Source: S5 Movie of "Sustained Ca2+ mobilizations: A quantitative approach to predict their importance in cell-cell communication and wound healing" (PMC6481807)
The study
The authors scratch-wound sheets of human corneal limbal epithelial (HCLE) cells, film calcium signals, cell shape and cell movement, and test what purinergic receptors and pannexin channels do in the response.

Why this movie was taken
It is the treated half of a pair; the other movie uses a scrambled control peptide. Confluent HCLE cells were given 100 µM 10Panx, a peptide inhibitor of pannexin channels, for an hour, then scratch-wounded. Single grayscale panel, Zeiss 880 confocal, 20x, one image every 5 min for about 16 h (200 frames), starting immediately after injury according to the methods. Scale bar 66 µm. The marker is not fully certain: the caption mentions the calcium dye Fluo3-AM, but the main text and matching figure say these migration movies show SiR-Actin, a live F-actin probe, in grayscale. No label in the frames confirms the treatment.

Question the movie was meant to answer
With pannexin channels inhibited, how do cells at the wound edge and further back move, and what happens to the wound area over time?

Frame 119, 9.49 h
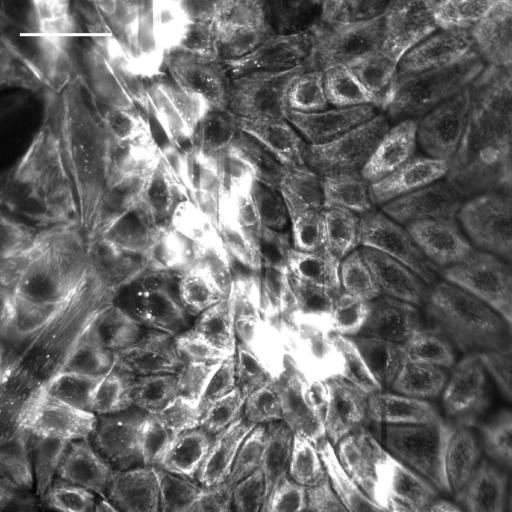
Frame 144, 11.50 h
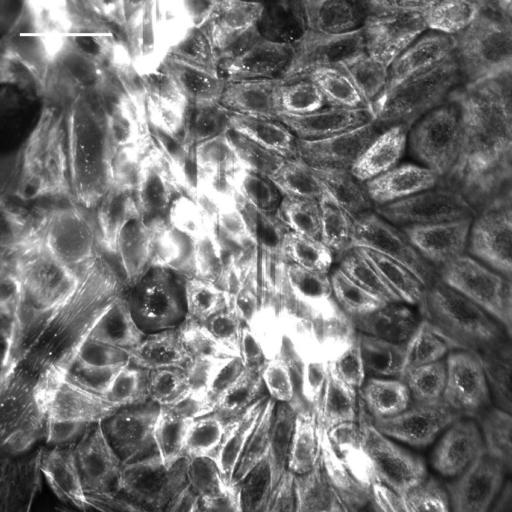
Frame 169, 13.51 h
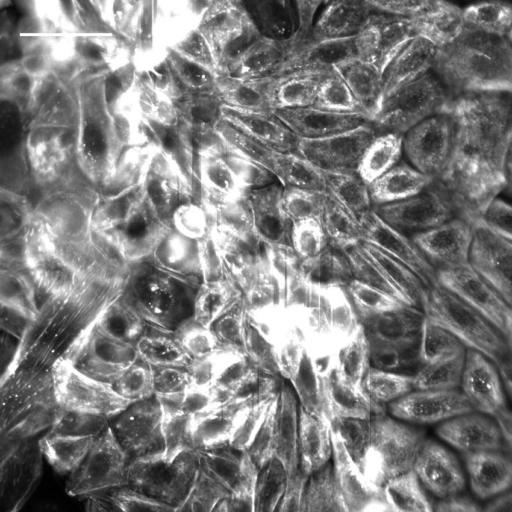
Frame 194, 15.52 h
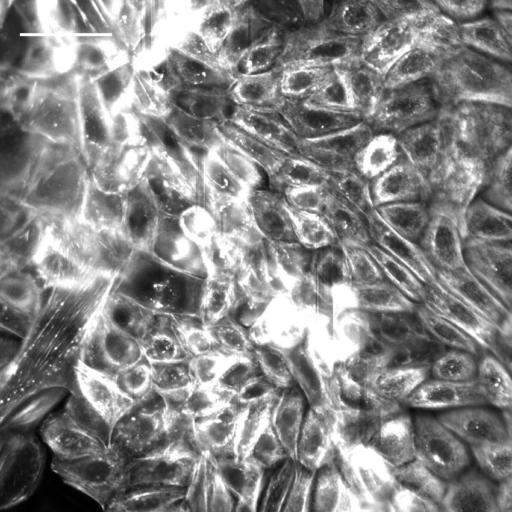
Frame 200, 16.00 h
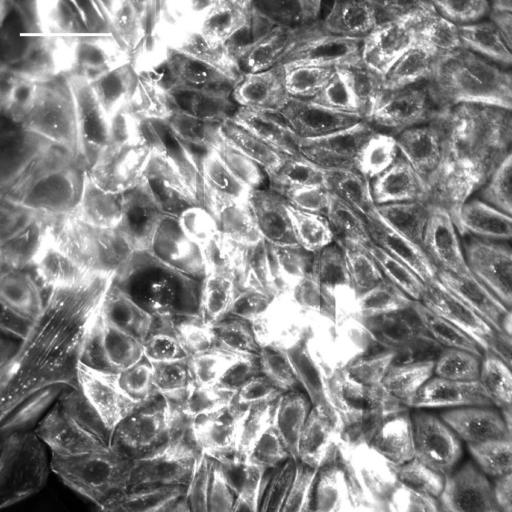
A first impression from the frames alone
A second substrate-dark opening forms in the follower sheet after the wound has closed. Seen: from about 10.8 h the followers part. The opening gets as dark as the original scratch, cells with F-actin-rich free edges line it, and it stops growing as the left-hand flow toward the seam stops (about 14.8 h), then shrinks slightly. Inference: the followers were pulled faster than cells behind could supply, so the sheet tore. Trans-seam pull and weak follower cohesion would then show up as a delayed remote defect. The control shows only a small late dark patch. If this recurs with 10Panx, pannexin signalling may couple rear rows to the front.

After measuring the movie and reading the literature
Late gap in cell sheet behind healed wound
About two hours after a scratch in a sheet of corneal cells had closed, a nearly bare patch appeared at the lower-left corner of the picture and grew for four hours, but it is cut off by the picture edge, so nobody can tell whether the sheet tore there or an existing hole moved into view.

When a scratched epithelium closes, the cells behind the edge should spread and keep the sheet whole. In this 10Panx movie a second dark area appears at the lower-left corner about two hours after the scratch has sealed. What cannot be tested comes first: it touches the bottom border in 64 of 64 frames, so its birth, far side and size are out of view, and nothing here marks junctions, membrane or depth.

The observation itself holds. Area rises from 94 px at 10.9 h to 2333 px at 14.8 h and then falls 29%. By a stricter fixed test there is nothing at the sampled frames 118-136, 1709 px at 14.8 h and 1328 px at 16 h. It becomes almost as dark as the scratch, with medians of 2-3 at frame 185 against 12 or more in dim cells. Bright free edges line it and one rim cell retracts. Two points go the other way: at first it reads about 9-15 levels, and a faint smear stays at its base. A thin remnant or unfocused material is possible.

Growth ends as corner motion toward the seam fades from 8.0 px/h to about zero. Yet the proposed pull from the front does not fit the moment of opening. The corner moved faster than the cells ahead in 12 of 12 frame steps, 8.0 versus 4.6 px/h. Cells ahead led by at most 1.1 px/h in the preceding hours, and by 1.5-2.0 px/h only after growth had stopped. Lag of rows further back is untested.

The apex rim cell was carried about 40 px upward while the dark edge advanced at least 57 px. Elsewhere cells moved only 3-9 px, so retraction and sideways parting also contributed. An existing hole moving into view is thus at least as likely as a new tear. A cleft near the same place had opened at 7.7-9.9 h, partly before closure, hinting at a weak boundary (inference).

The scrambled control has no substrate-dark patch in 0 of 121 frames' worth of exceptions, that is, none in frames 80-200. It does have a dimmer-than-average patch at its own bottom border, 13-14 levels, probably a low-label cell. One field per arm cannot show a pannexin effect.

The paper's Fig 8 stops at 6 h of traces and about 9.2 h of closure, and the text does not mention the opening. Growing gaps in migrating endothelial sheets are known (PMC8064576). I judge this one real, border-cut gap of a known kind, with its cause undecided.

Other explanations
1. Existing hole, second scratch or lifted sheet edge carried into view, about 0.45-0.5. For: border contact in 64 of 64 frames; upward carriage of the apex cell. Against: retraction and parting seen in the field. Needs a wider field; cannot be run.
2. Followers torn by pull from the closed seam (first reader), about 0.15. For: growth ends with the flow; rim cell retracts. Against: corner outran the cells ahead in 12 of 12 steps at opening; strongest inward flow was at about 3-6 h. Lag of rows further back is untested.
3. Local junction failure or cell loss at or below the border, about 0.2. For: an earlier cleft near the same cell boundary, lateral widening. Against: no fragmenting cell in frames 121-141; one rounded cell at 121-124 spreads and becomes the rim cell, so rounding or division there is not excluded. Needs a junction marker.
4. Very low-label or out-of-focus cell over the area, about 0.15. For: 9-15 levels at first, smear at the base. Against: later levels of 0-3, several times below any dim cell measured. Needs a membrane dye or z-stack.
5. Pannexin block weakens rear-to-front coupling, about 0.05. For: no substrate-dark patch in the one control. Against: one field per arm, object truncated.

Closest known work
Nearest: PMC8064576 (opened in passages): scratched and unscratched endothelial sheets form transient gaps at divisions, and without sodium some persist, enlarge and fuse. Same: late growing gaps in a migrating sheet. Differs: endothelium, sodium removal, whole gaps seen. What is left as new here is only a single border-cut instance in human corneal epithelium given 10Panx.
PMC13469578 (opened in passages): model of spontaneous persistent holes from collective motion, citing MDCK on soft gels. Differs: model; high friction suppresses holes.
PMC11525174 (opened in passages): suspended MDCK sheets crack along junctions under stretch or contractility. Differs: no substrate, imposed tension.
PMC8295002 (opened in passages): same group; 10Panx-treated corneas show altered F-actin at the edge, and it cites stretched cells in 10Panx movies. No remote hole in the passages read.
A search for pannexin block and sheet gaps gave no match in the titles and openings returned.

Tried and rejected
Stage drift or splice: rejected, no step above 0.4 px. Low-label cell: mostly rejected on brightness, but early levels of 9-15 and the smear remain unexplained. Display scaling: not the cause; the frame median rises while the opening falls. Control recurrence: 0 of 121 frames by the fixed test; the relative threshold also flags dimmer-than-average patches in both movies, including the upper-left low-label area of the main movie, so it was not used for the comparison. Stretch from the seam: wrong sign in 12 of 12 steps at opening, small right sign (up to 1.1 px/h) hours earlier and 1.5-2.0 px/h after growth stopped. Template matching was quantised at about 3 px/h, so dense flow with a synthetic check replaced it. A first scratch reference fell on bright debris and was replaced by a frame-5 mask pre-selected as below 4; the unselected counts in checks carry the comparison. My earlier wording that the opening is 0-3 levels throughout was too strong: its masked median is 3-9 over frames 150-200.

